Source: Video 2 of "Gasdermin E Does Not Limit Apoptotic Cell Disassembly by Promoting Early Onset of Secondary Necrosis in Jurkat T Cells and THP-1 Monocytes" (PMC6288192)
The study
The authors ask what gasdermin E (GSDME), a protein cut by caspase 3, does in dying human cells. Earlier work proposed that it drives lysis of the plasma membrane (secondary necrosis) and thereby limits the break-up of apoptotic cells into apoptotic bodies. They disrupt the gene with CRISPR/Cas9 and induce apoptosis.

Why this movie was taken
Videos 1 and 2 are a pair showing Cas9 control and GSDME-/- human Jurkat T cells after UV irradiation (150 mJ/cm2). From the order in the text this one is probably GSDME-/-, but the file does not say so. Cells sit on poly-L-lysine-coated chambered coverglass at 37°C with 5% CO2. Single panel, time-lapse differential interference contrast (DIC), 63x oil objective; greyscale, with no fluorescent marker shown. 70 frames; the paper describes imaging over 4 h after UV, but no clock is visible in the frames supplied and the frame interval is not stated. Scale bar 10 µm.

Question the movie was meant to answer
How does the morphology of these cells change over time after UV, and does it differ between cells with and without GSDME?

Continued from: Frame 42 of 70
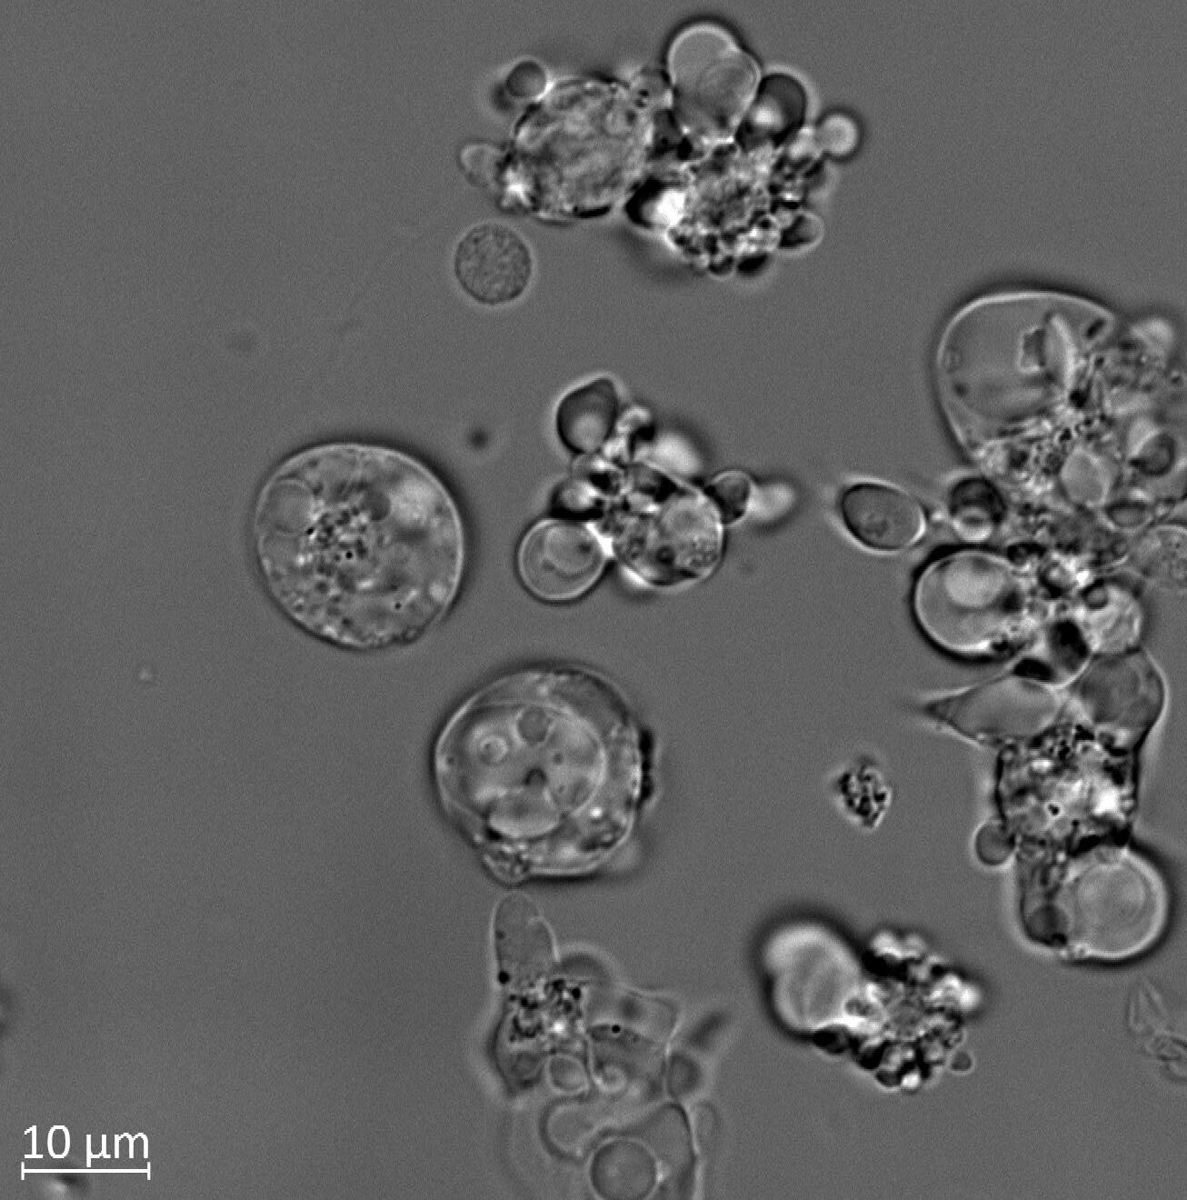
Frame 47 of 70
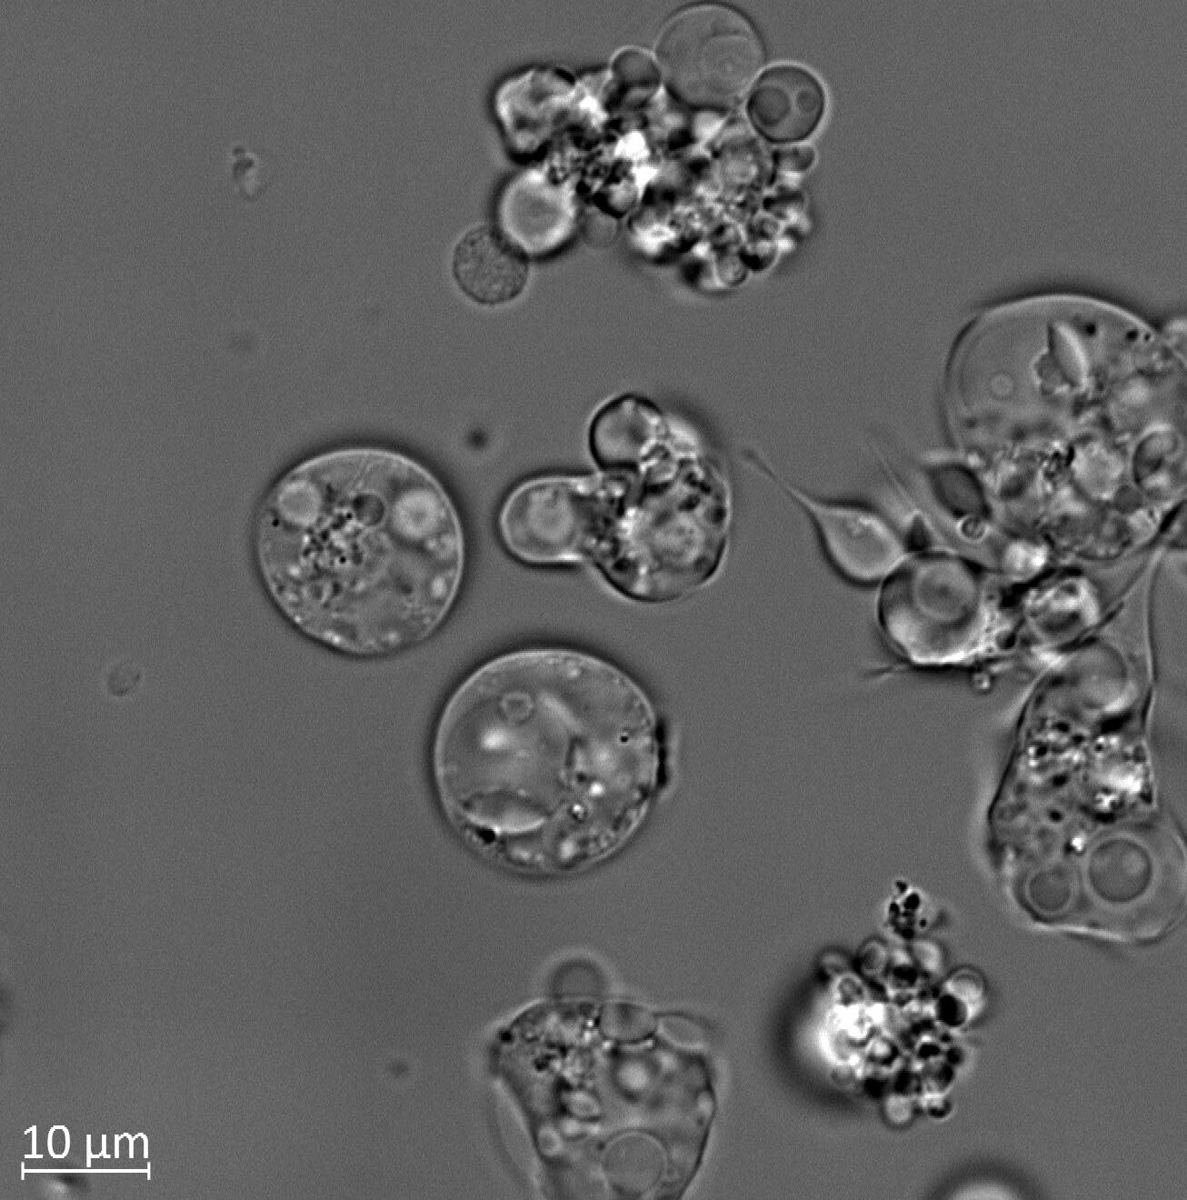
The dying Jurkat cells are increasingly leaving the lobed state, now including the two most spread-out ones. The lower stacked cell's contracted core and lobes merge between frames 43 and 46 into one body about 24 µm long, with its granules dispersed and two round inclusions at its base. The lowest cell draws its pale lobes and blunt strand back under a shared outline, so the fragmentation I emphasised at frame 35 was largely reversible. Blebs still connected to the body need only cortical relaxation to flow back together; failing actomyosin contraction, perhaps from ATP loss, is the probable cause.

The lower central cell enlarges slightly, from about 16.5 µm at frame 44 to 17.5 µm now, while the left-hand sphere stays near 16 µm. Slow water entry fits the first; the second may be osmotically balanced or already leaky, which DIC cannot separate. If GSDME is absent, this rounding and swelling does not require it.

Later deaths lag: the last cell to enter execution has broken into lobes, while the upper central cell now has fewer, broader ones. The middle stacked cell draws one side lobe into a spindle with a thin tail.

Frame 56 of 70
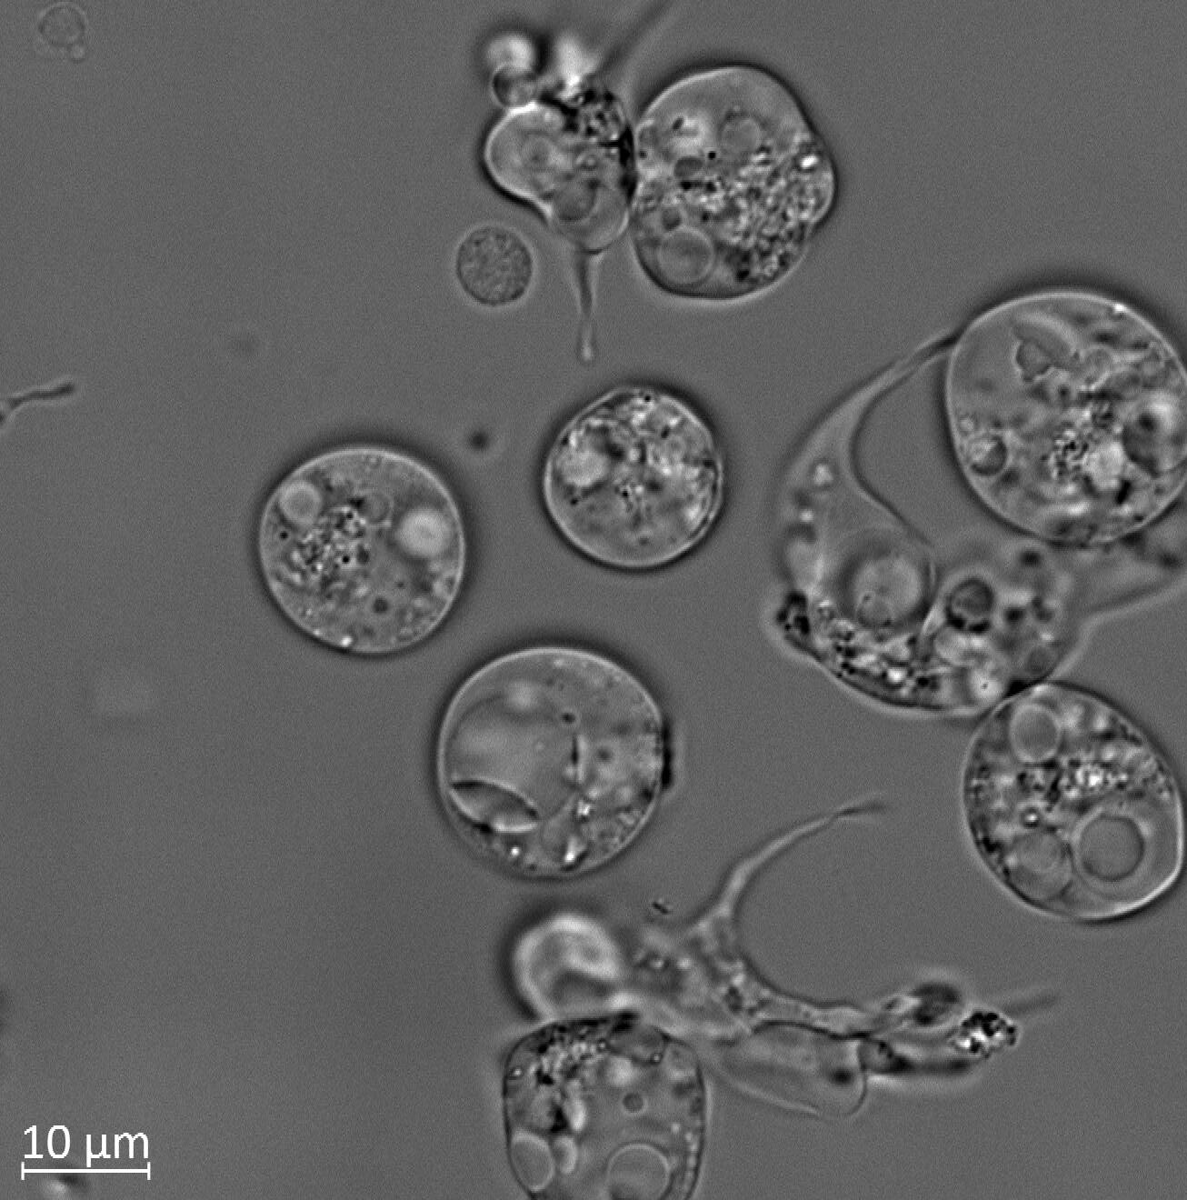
The Jurkat cells that died later are now repeating the sequence of the early ones: bleb, in some cases draw out strands, then flow back into one body. The upper central cell's lobes merge by frame 49 and it is a sphere about 14 µm across by frame 56. The right-hand cell of the upper pair, still a bleb cluster at frame 51, gathers into a smooth body of about 15 by 18 µm by frame 56, and the lower stacked cell rounds into an oval. Contraction has probably failed in each cell on its own schedule.

The middle stacked cell shows how far a lobe can be drawn out and still return. Its spindle stretches upward to the upper pair on a thin neck by frame 52, while another strand runs down toward the lower right cell; the lower strand is gone by frame 54 and the spindle broadens into the body by frame 56. The round lobe at the spindle's foot, which I thought might be pinching off at frame 31, comes under the same outline as the granular core. The lower right cell converts its blebs into beaded strands, then broader, paler processes.

The left-hand and lower central spheres neither enlarge nor visibly burst, suggesting osmotic balance or existing leakiness. Fragmentation remains largely reversible, but GSDME status stays unresolved without the paired movie.

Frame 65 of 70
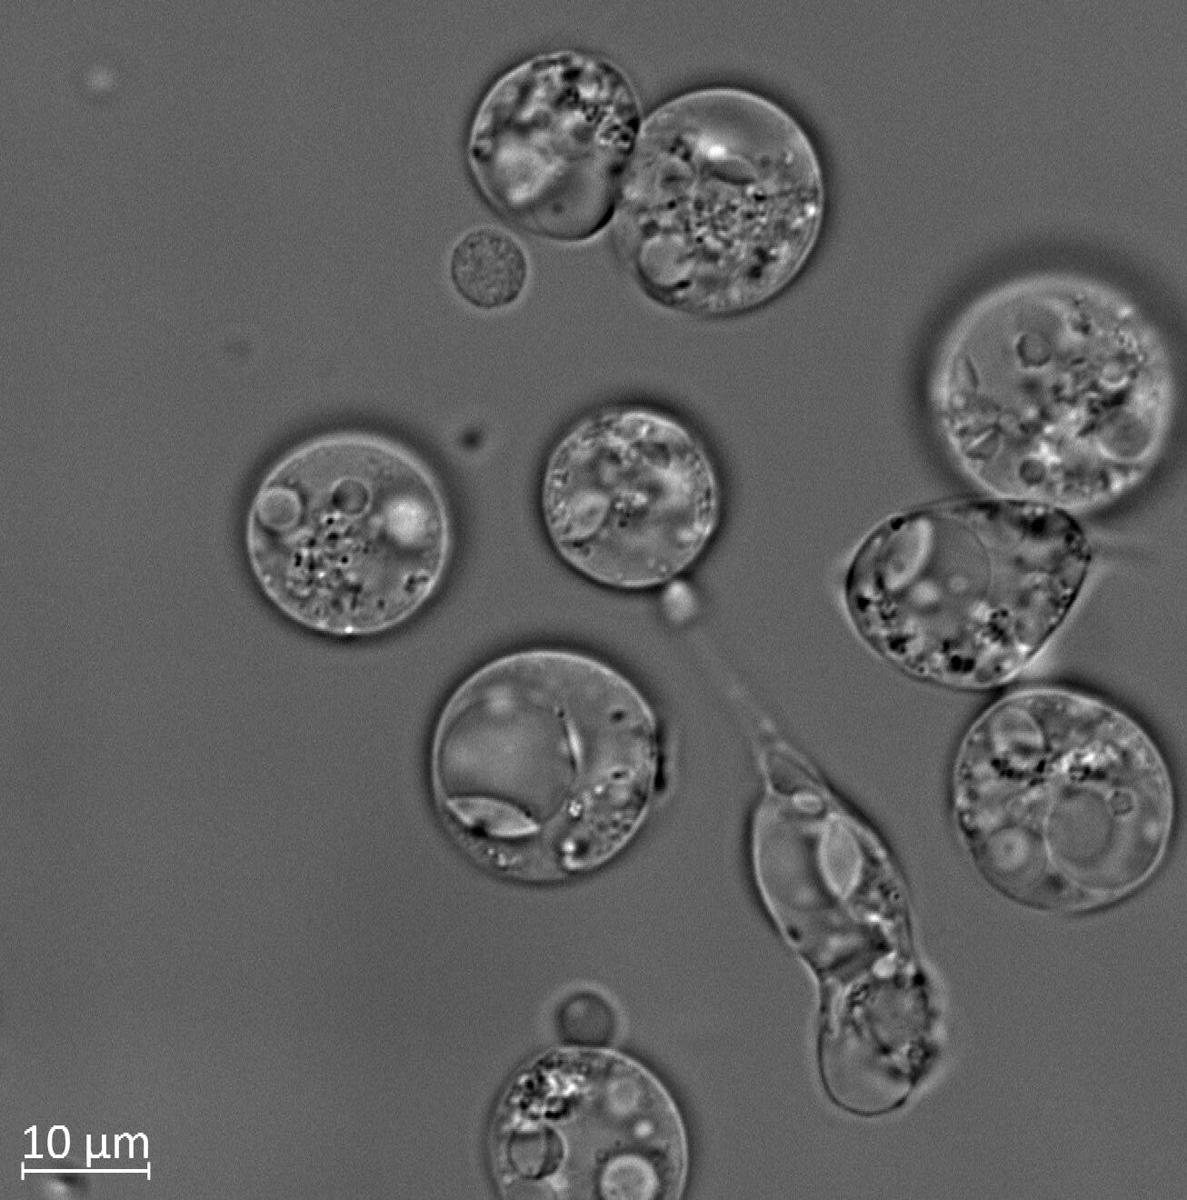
The late-dying Jurkat cells are finishing the switch from lobes to rounded bodies, so fragmentation again proves largely reversible. The left-hand cell of the upper pair, the last to enter execution, still has separate lobes at frame 61, gathers them by frame 63, and is now nearly spherical at about 14 to 15 µm. The middle stacked cell withdraws its long upper process between frames 57 and 58 and compacts more slowly, keeping a tapered end. Connected lobes probably flow together as actomyosin contraction fails.

The lower right cell lags. It replaces its spread strands with a two-lobed body and a thin tether, whose bulb lies against the upper central sphere; attachment is plausible, fusion unproven. No fragment is clearly released as its strands are drawn in: the granular clump that touched one strand at frames 56 and 57 was already floating free before that, so it is probably debris that stuck briefly.

The left-hand and lower central spheres remain about 16 and 17.5 to 18 µm with continuous outlines and internal compartments. This stable size fits osmotic balance or existing leakiness; without a permeability marker, intact outlines cannot exclude lysis or establish GSDME status.

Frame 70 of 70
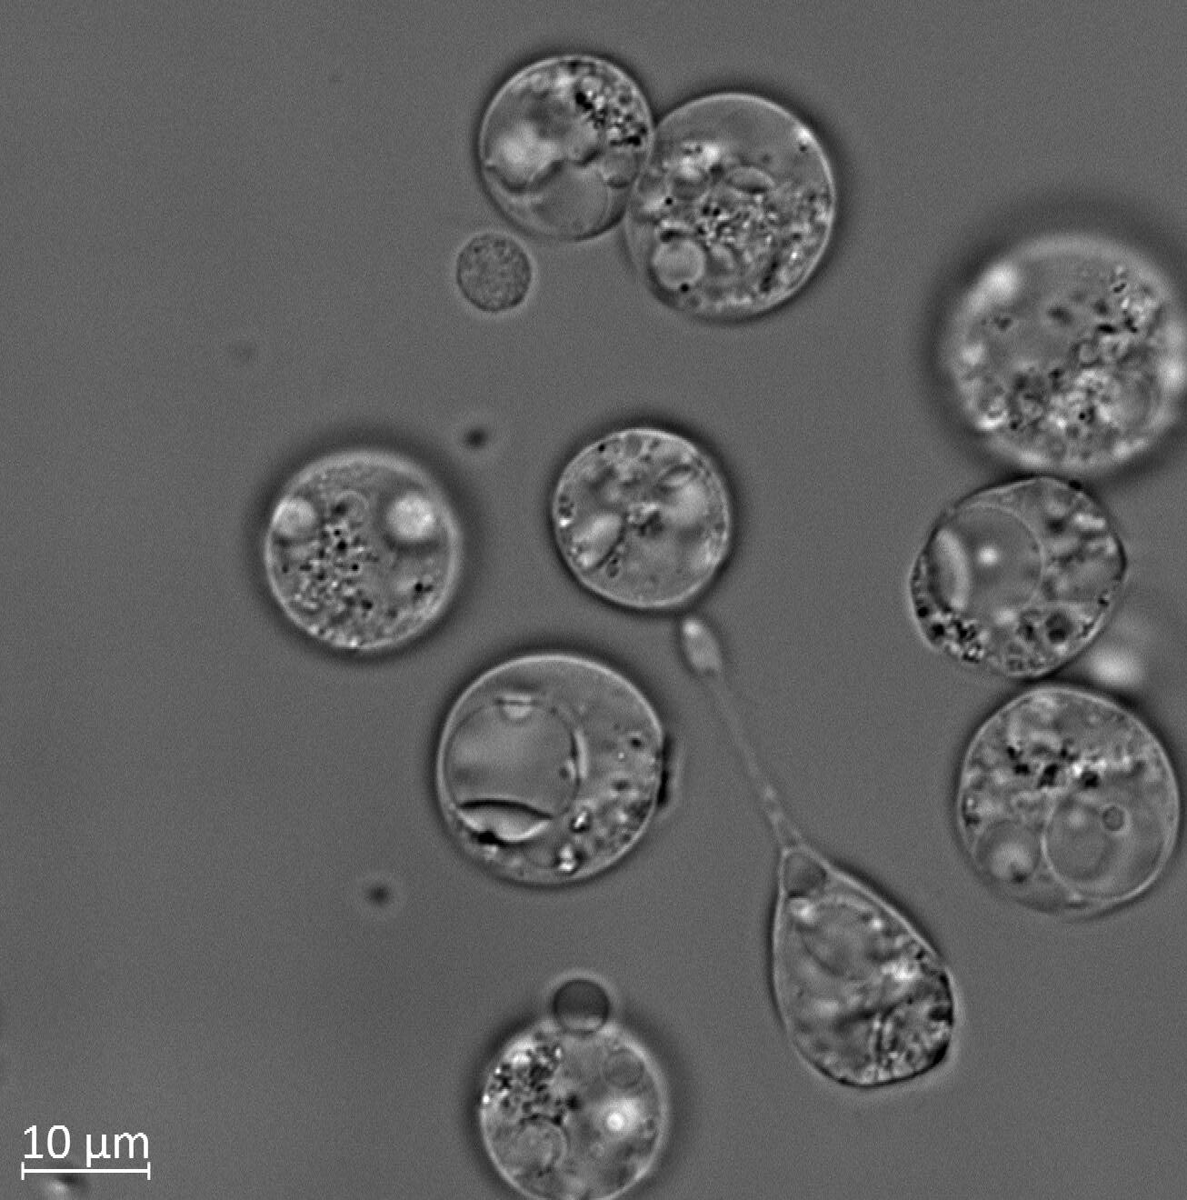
The last lobed Jurkat cell now gathers itself up, so all ten cells in view have reversed most of their fragmentation. The lower right cell's two lobes merge by frame 67, shortening its body from about 28 to 19 µm and leaving a teardrop about 14 µm wide. Its tether persists, but the bulb now sits just clear of the upper central sphere, so fusion is unlikely and any attachment was loose.

The middle stacked cell loses its tapered end around frame 68 and rounds from about 19 to 17 µm, probably as residual adhesion or cortical tension gives way. The top stacked cell's inclusions keep shifting while it drifts out of focus, consistent with a fluid, poorly structured interior.

The older spheres neither enlarge nor burst. If these cells lack GSDME, blebbing, rounding and ballooning can all proceed without it, but lysis, and any difference in timing, needs a permeability dye and the paired control.

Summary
Jurkat cells die here in sequence, each on its own schedule. Known biology suggests UV damage leads to mitochondrial permeabilisation and caspase 3 activation, with cleaved ROCK1 driving actomyosin contraction; the movie shows only shape. At frame 1 the cells are intact and spiky. Blebbing begins at frame 7 in the top stacked cell and at frame 41 in the last cell, with each collapse taking only a few frames. Cytoplasm is pushed into lobes and pale bubbles, and the lowest cell draws out beaded strands (frames 24–37).

From about frame 33 contraction appears to fail. Lobes flow back together, first in the left-hand, top stacked and lower central cells (frames 37–41), later in the others, and last in the lower right cell (frame 67). By frame 70 all ten tracked cells have continuous outlines and dispersed granules; most are near-spherical and one is a teardrop. Water entry probably contributes. If 70 frames span the paper's 4 h, one frame is roughly 3.4 min, but the interval is unstated.

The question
The movie answers the first part. The morphological course is clear: intact (frame 1), blebbing (10), lobed with strands (19–37), merging (33–67), rounded or ballooned (70). Few fragments clearly separate, and most lobes and strands return to the body.

The paired Video 1 shows the same course in four cells: blebbing, lobes, then smooth or rounded bodies. Neither file states its genotype, but if they are the control and GSDME-/- pair, blebbing, reversal of fragmentation and ballooning occur both with and without GSDME. This differs from GSDME-deficient macrophages in other work, which did not swell but broke into small apoptotic bodies (PMC5216131); later work in other systems also found secondary necrosis that does not need GSDME (PMC12697764).

A difference in lysis or timing remains possible. In Video 1 one rounded cell of about 15 µm loses its smooth rim around frames 69–70 and becomes a granular mass of about 12 to 13 µm, probably rupture. No tracked cell does so here. One case among four cells, with an unknown frame interval, proves no difference, and DIC cannot show when membranes become permeable.

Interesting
1. Rounded cells end near their starting diameter: the left-hand cell is about 16 µm early and late, the upper central cell about 14 µm both times, and the lower central cell 16 then 17.5 to 18 µm. Ballooning may therefore mainly restore lost volume, with little membrane shed. Moderately sure, since DIC gives one plane. Test with 3D membrane imaging and volume measurement.

2. Large clear compartments appear inside rounded cells, about 10 µm wide in the lower central cell at frame 70; similar ones form in Video 1. They could be vacuoles, reabsorbed blebs or swollen nuclei. Their presence is fairly sure, their identity unknown. Test with DNA, nuclear-envelope and plasma-membrane markers plus an extracellular dye.

3. Blebbing onset precedes rounding by roughly 18–36 frames, varying even between neighbours. ATP loss or permeabilisation might set this delay. Fairly sure of the variation, speculative about the cause. Test with an ATP sensor, a caspase reporter and a permeability dye in single cells, with and without ROCK inhibition, in both genotypes.

